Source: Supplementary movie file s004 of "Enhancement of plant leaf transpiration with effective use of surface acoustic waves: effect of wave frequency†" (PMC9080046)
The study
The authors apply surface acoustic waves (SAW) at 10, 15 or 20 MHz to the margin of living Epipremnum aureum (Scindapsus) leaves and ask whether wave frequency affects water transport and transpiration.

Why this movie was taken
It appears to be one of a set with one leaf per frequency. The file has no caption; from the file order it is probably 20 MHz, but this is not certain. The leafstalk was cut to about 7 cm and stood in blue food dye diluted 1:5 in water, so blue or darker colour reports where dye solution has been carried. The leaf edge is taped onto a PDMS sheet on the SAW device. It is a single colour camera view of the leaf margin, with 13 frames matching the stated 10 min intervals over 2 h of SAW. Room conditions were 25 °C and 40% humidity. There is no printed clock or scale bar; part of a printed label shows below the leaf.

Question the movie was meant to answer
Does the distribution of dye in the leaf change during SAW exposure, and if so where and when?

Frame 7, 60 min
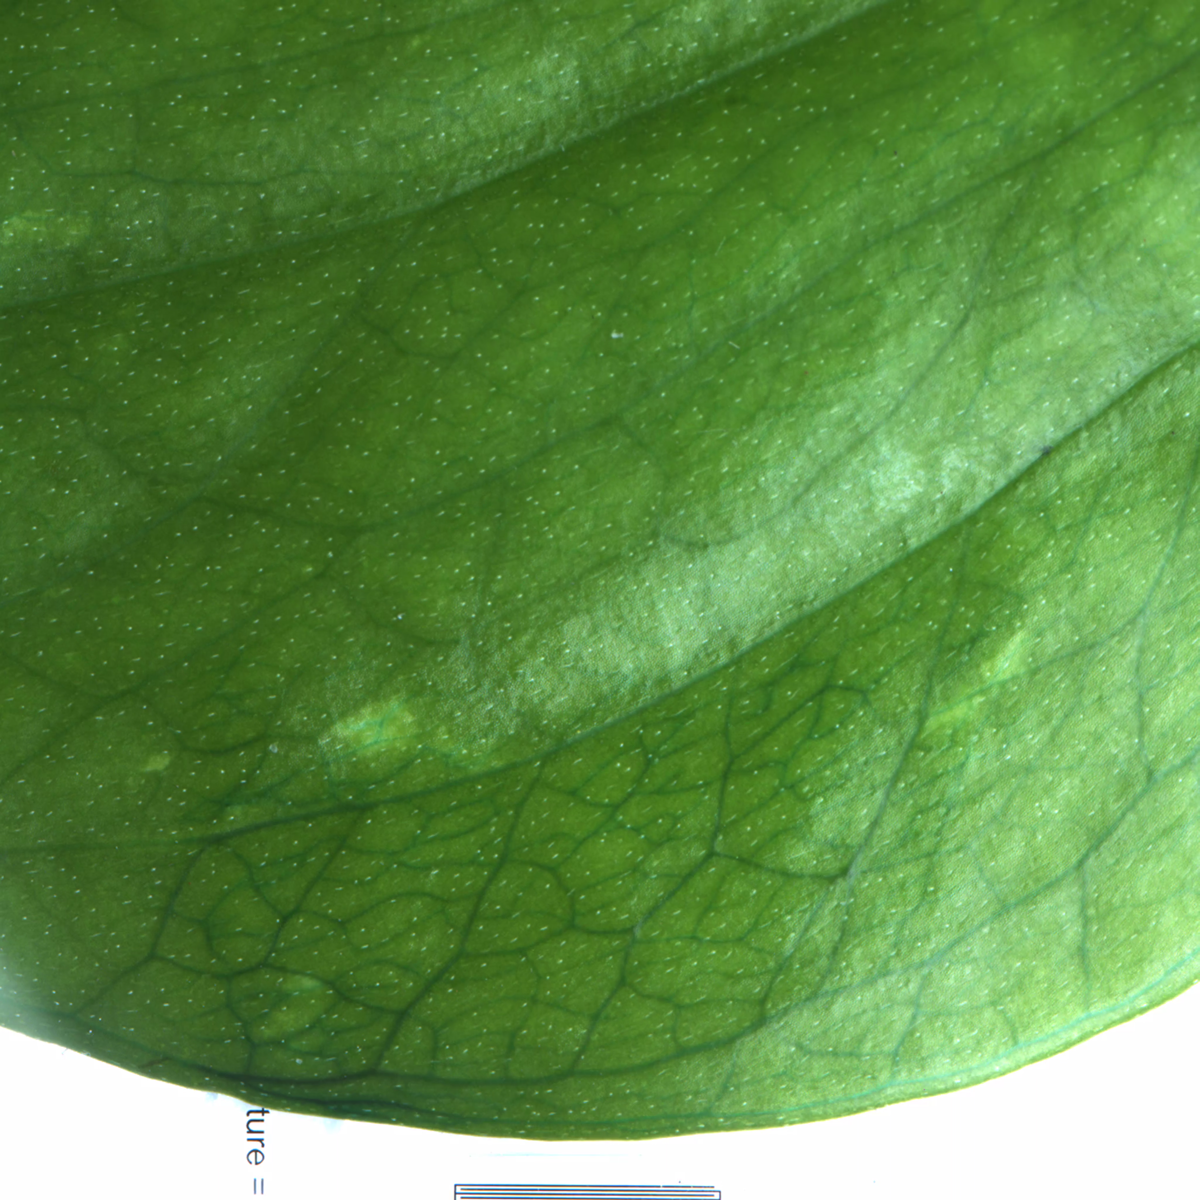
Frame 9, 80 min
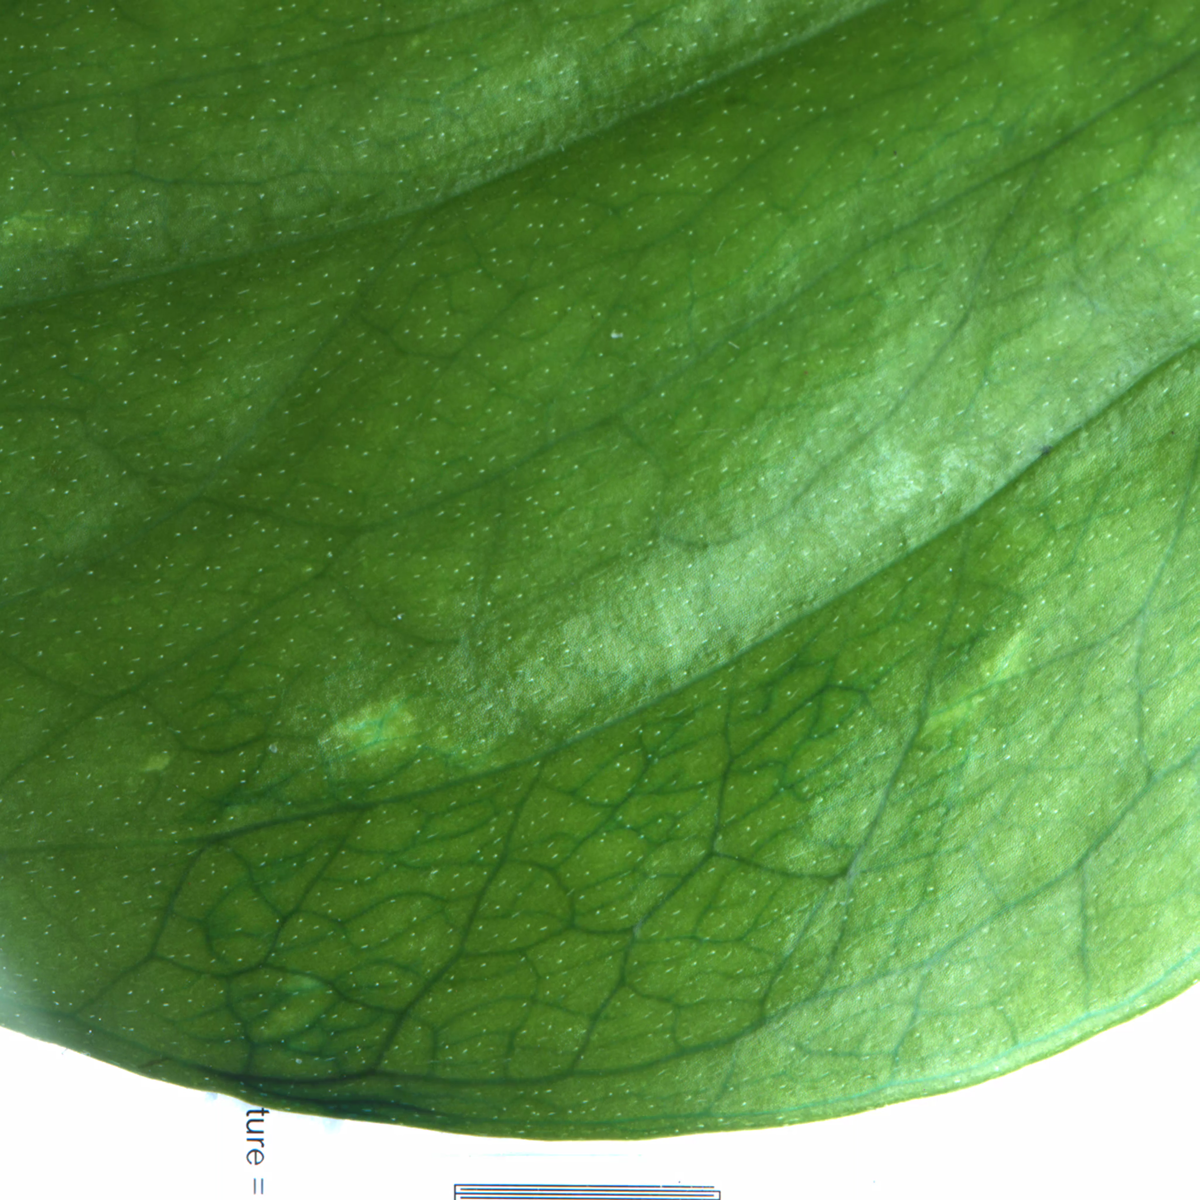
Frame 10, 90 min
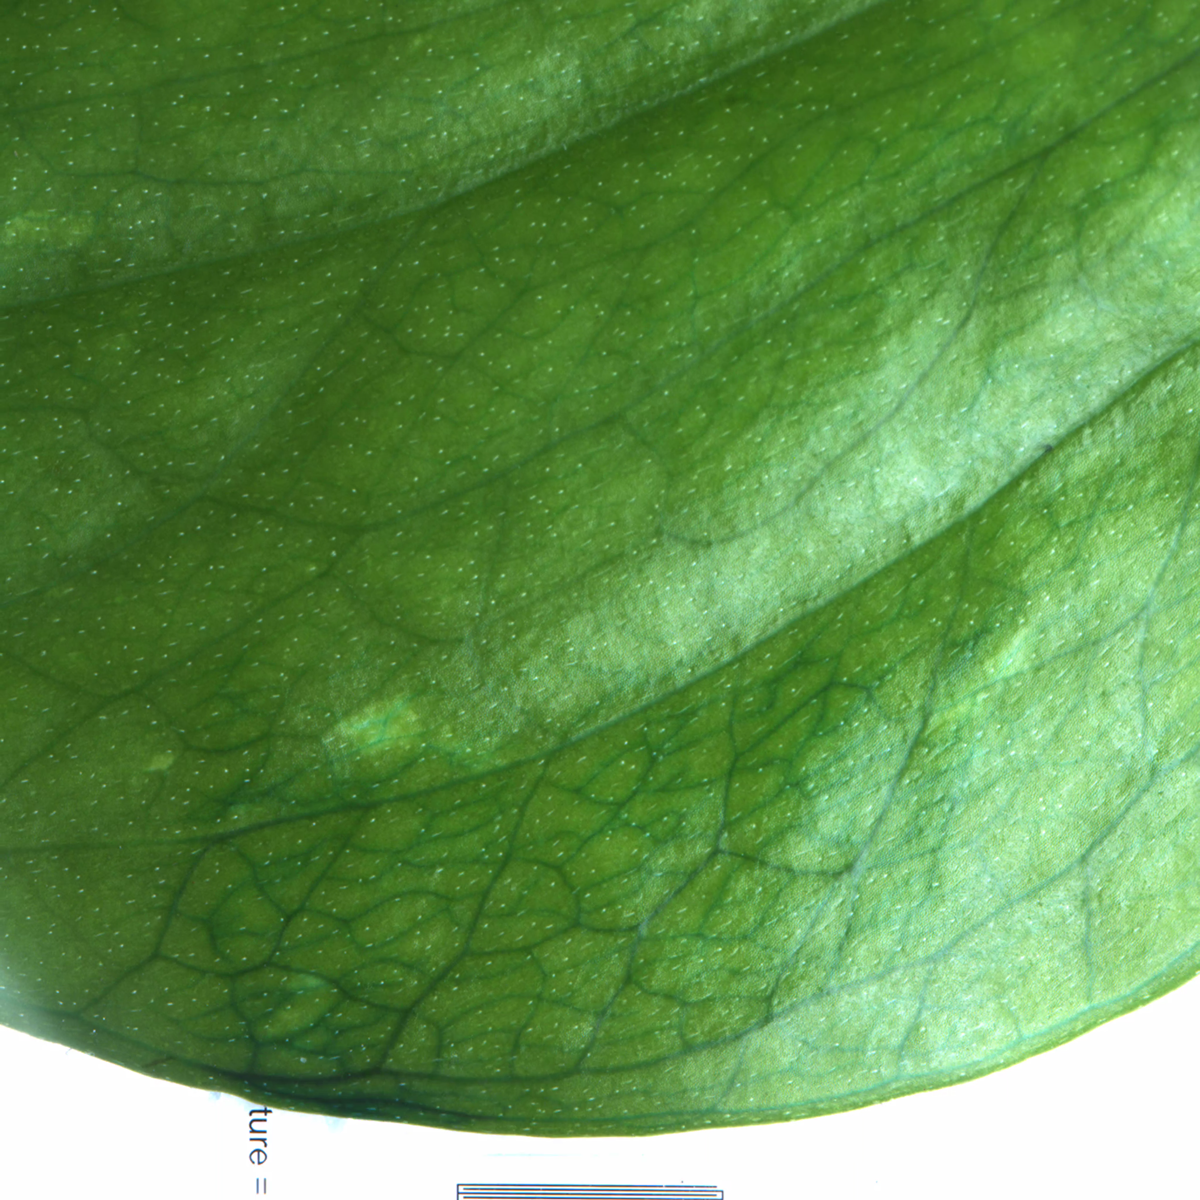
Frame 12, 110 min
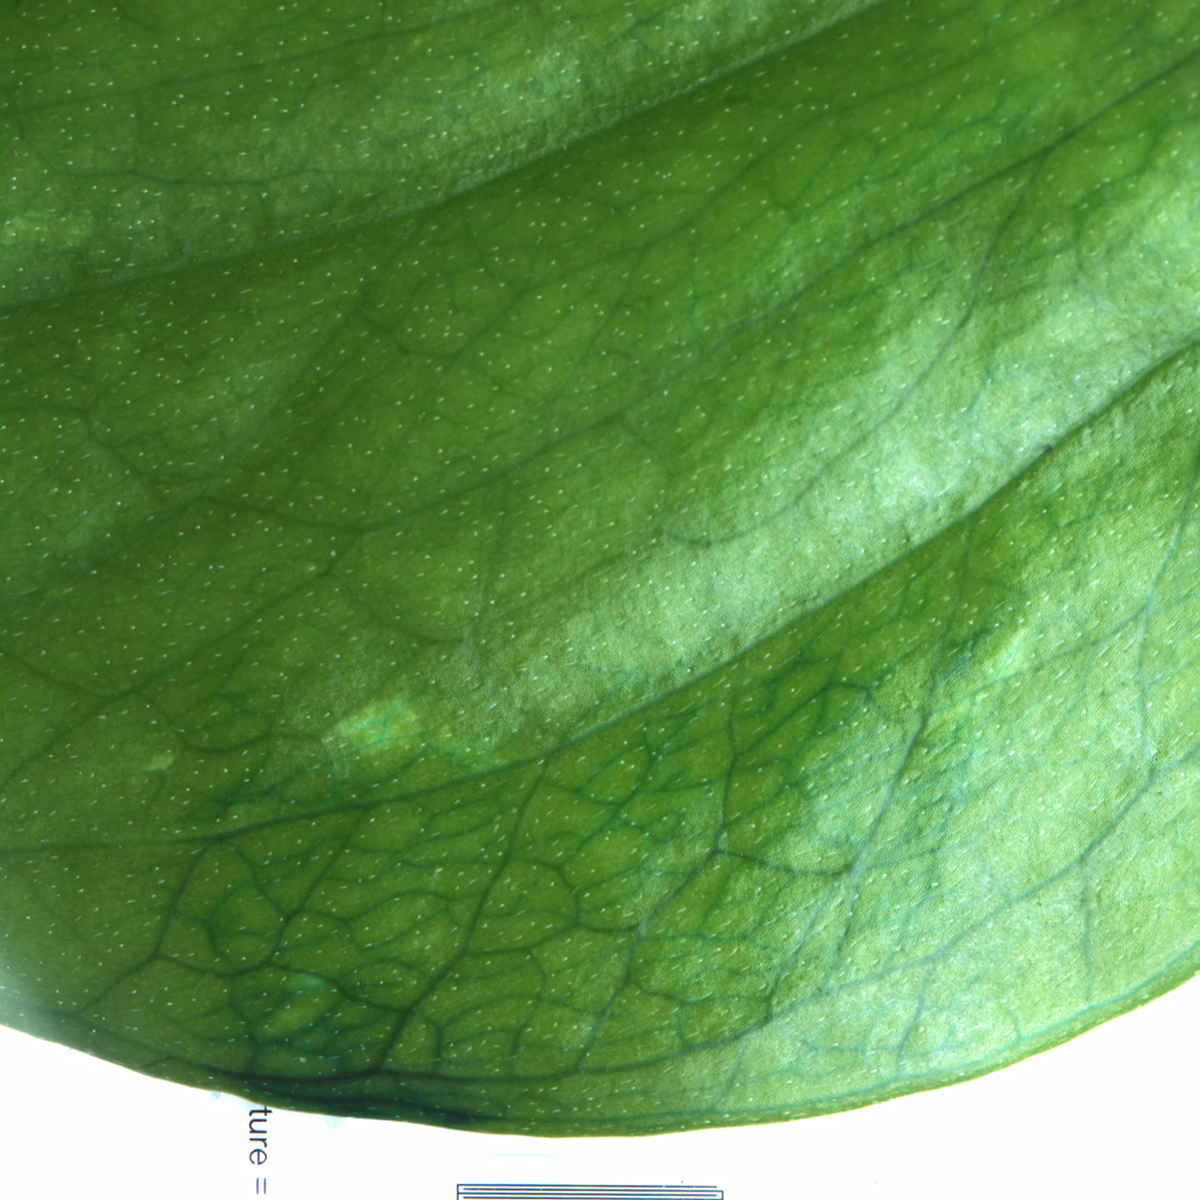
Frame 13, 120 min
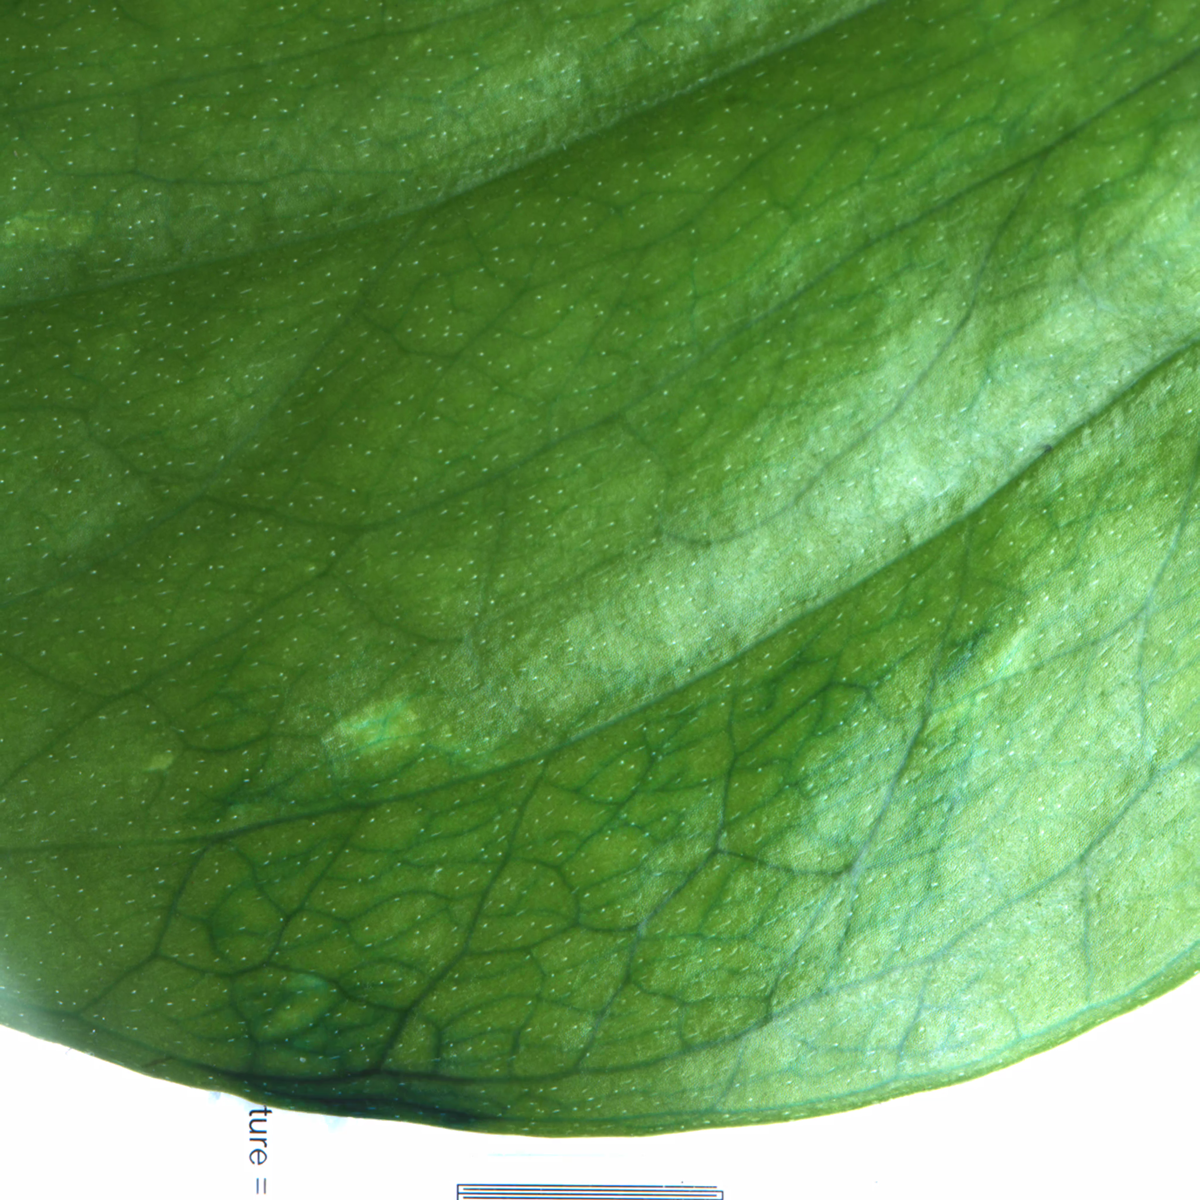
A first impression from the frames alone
Marginal leak phase: tissue between vein endings keeps staining after vein contrast in the mesh has levelled off. Frames: fine veins here are separate at 40-60 min, gain soft blue-green fringes by about 70-80 min, then merge into a diffuse dark patch that is still growing at 120 min. The wider mesh keeps the same layout and nearly the same contrast. Established: water leaves minor veins through the bundle sheath and walls, and evaporation can strand solute. Inference: dye delivery shifts from filling conduits to depositing outside them. Evaporative stranding, acoustic or thermal damage to bundle-sheath and mesophyll membranes, or liquid flooding of air spaces could each produce this. The late onset suggests a threshold or accumulated effect, but slow deposition could look the same.

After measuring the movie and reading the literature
Dye spreads between veins at the leaf edge
When sound waves are applied to the edge of a leaf drinking blue dye, the edge veins darken first and then the tissue between them stains too, in all three leaves filmed; this is what dye left behind by evaporating water would do, and the same order was already described in an earlier rose-leaf study.

A leaf stands in blue dye while sound waves reach its edge. The first reader saw tissue between the finest edge veins go on staining after the vein mesh had levelled off. I checked this by measuring red absorption in veins and in the gaps between them.

What cannot be tested comes first. There is no untreated dye movie, no section and no viability stain, so cause and tissue site stay inferred.

What is seen: in 3 of 3 leaves (10, 15 and 20 MHz, one each), veins darken first and the gaps in the margin facing the transducer stain later. In the 20 MHz strip, gaps go from 0.103 at 50 min to 0.223 at 80 and 0.660 at 120, while the mesh changes little after 90 min. As a check, I compared another stretch of margin of the same leaf. In all three leaves, at three gap definitions, late gap staining is stronger in the dark stretch: slopes 4.7-9.4 against about zero at 20 MHz, 3.4-3.7 against 0.7-1.0 at 10 MHz, and 1.1-5.9 against 0.1 at 15 MHz.

What went against my reading: I first thought gaps outpaced veins in every leaf. With other gap definitions that holds fully only at 10 MHz; it fails at 8 px at 20 MHz and at 6 and 8 px at 15 MHz. Round the small pale patch, gaps follow veins at a near-constant ratio within each continuous part. Light spread or unresolved fine veins may therefore supply part of the signal. A dark floor may add to the loss of vein contrast. The picture also shifts and glare rises between frames 9 and 10, so that step is not used.

A threshold is not established. A clear bend near 70-80 min is present in 1 of 3 leaves, 10 MHz; the others rise gradually.

The simplest account is that water leaves the vein ends and evaporates, and dye stays behind. Damage is not excluded, but the surface reached only about 30.5 C, and nothing in the pixels requires damage or flooding.

The source paper already says dye is diffused and concentrated in veins and mesophyll, attributes this to evaporation, and reports a rapid 20 MHz rise after 70 min (Fig. 5A). Gomez 2017 described the sequence in rose leaves on a similar device: veins first, then slow accumulation between them. What remains is a vein/gap separation in three Epipremnum leaves and a warning about frames 9-10. Low interest.

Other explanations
1. Damage to bundle sheath or mesophyll by sound or heat, letting dye leak. About 10%. For: late acceleration, sharpest at 10 MHz (strip gap increments 0.003-0.007 per 10 min at 40-70 min, then 0.026-0.044). Against: PDMS surface only about 30.5 C; in rose no evident damage except above 100 Vpp. No viability test, so not excluded.
2. Liquid flooding of air spaces. About 5%. For: smooth dark patch. Against: gradual growth outward from veins, no suddenly dark areole. No direct test.
3. Optical spread, unresolved overlapping veins, or focus, as the whole explanation. About 15%. For: gap/vein ratio near constant within each continuous part in the patch loops; gap signal falls with distance from the vein in the 20 and 15 MHz strips; gaps do not outpace veins at 8 px (20 MHz) or at 6 and 8 px (15 MHz). Against: the 10 MHz strip, where gaps outpace veins at 4, 6 and 8 px (3.4-3.7 against 1.8); steady sharpness.
4. Relighting at frame 10, 20 MHz only. It affects the 80-to-90 min step; it does not explain growth within frames 10-13, which is absent in the same leaf's other margin, nor the 10 MHz leaf.
5. Ordinary marginal accumulation without SAW. The far-margin comparison argues against edge position alone, but it is within-leaf, and the 10 MHz far margin also stains somewhat (gap slope 0.7-1.0). Not excluded; it overlaps the first explanation.

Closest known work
Nearest: PMC5374464 (Gomez 2017, rose leaf on SAW; passages opened). Same sequence: fluorescein in veins within 2 min, then slowly entering the area between veins, accumulating as water evaporates; blue food dye makes a concentrated spot within 30 min. Differs: rose, about 10 MHz only, a 2 mm spot, cooled device. Left as new: only vein and gap curves for Epipremnum at the margin, one leaf per frequency.
PMC9080046 (source, opened): same leaves; states dye in veins and mesophyll, does not separate them in time.
PMC5853479 (passages opened): bundle sheath as a barrier holding apoplastic tracers in xylem; background, no SAW.
Six searches gave nothing closer.

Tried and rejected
'Gaps darken faster than veins in all three leaves', my first reading, did not survive changing the gap definition: it holds at 3 of 3 definitions at 10 MHz, 2 of 3 at 20 MHz and 1 of 3 at 15 MHz, where the first count rested on 42 pixels in a slightly different box. Withdrawn as a general claim.
Red-minus-green absorbance: its strip vein signal stops rising after 80 min (0.161 to 0.137) while red absorbance keeps rising, because dense dye also absorbs green, so red was used.
Fixed-threshold diffuse area: inflated by the frame 10 glare jump (25,344 to 65,376 px) and, at 15 MHz, by the change of position after frame 1.
Line, curve and bend fits on the 20 MHz patch: a bend at 50-55 min only slightly better than a curve (BIC -88.0 against -86.8 for frames 2-9; -107.2 against -105.7 for 2-13, which spans the jump); no threshold claimed (which crashed before the other leaves). A check was a syntax error.

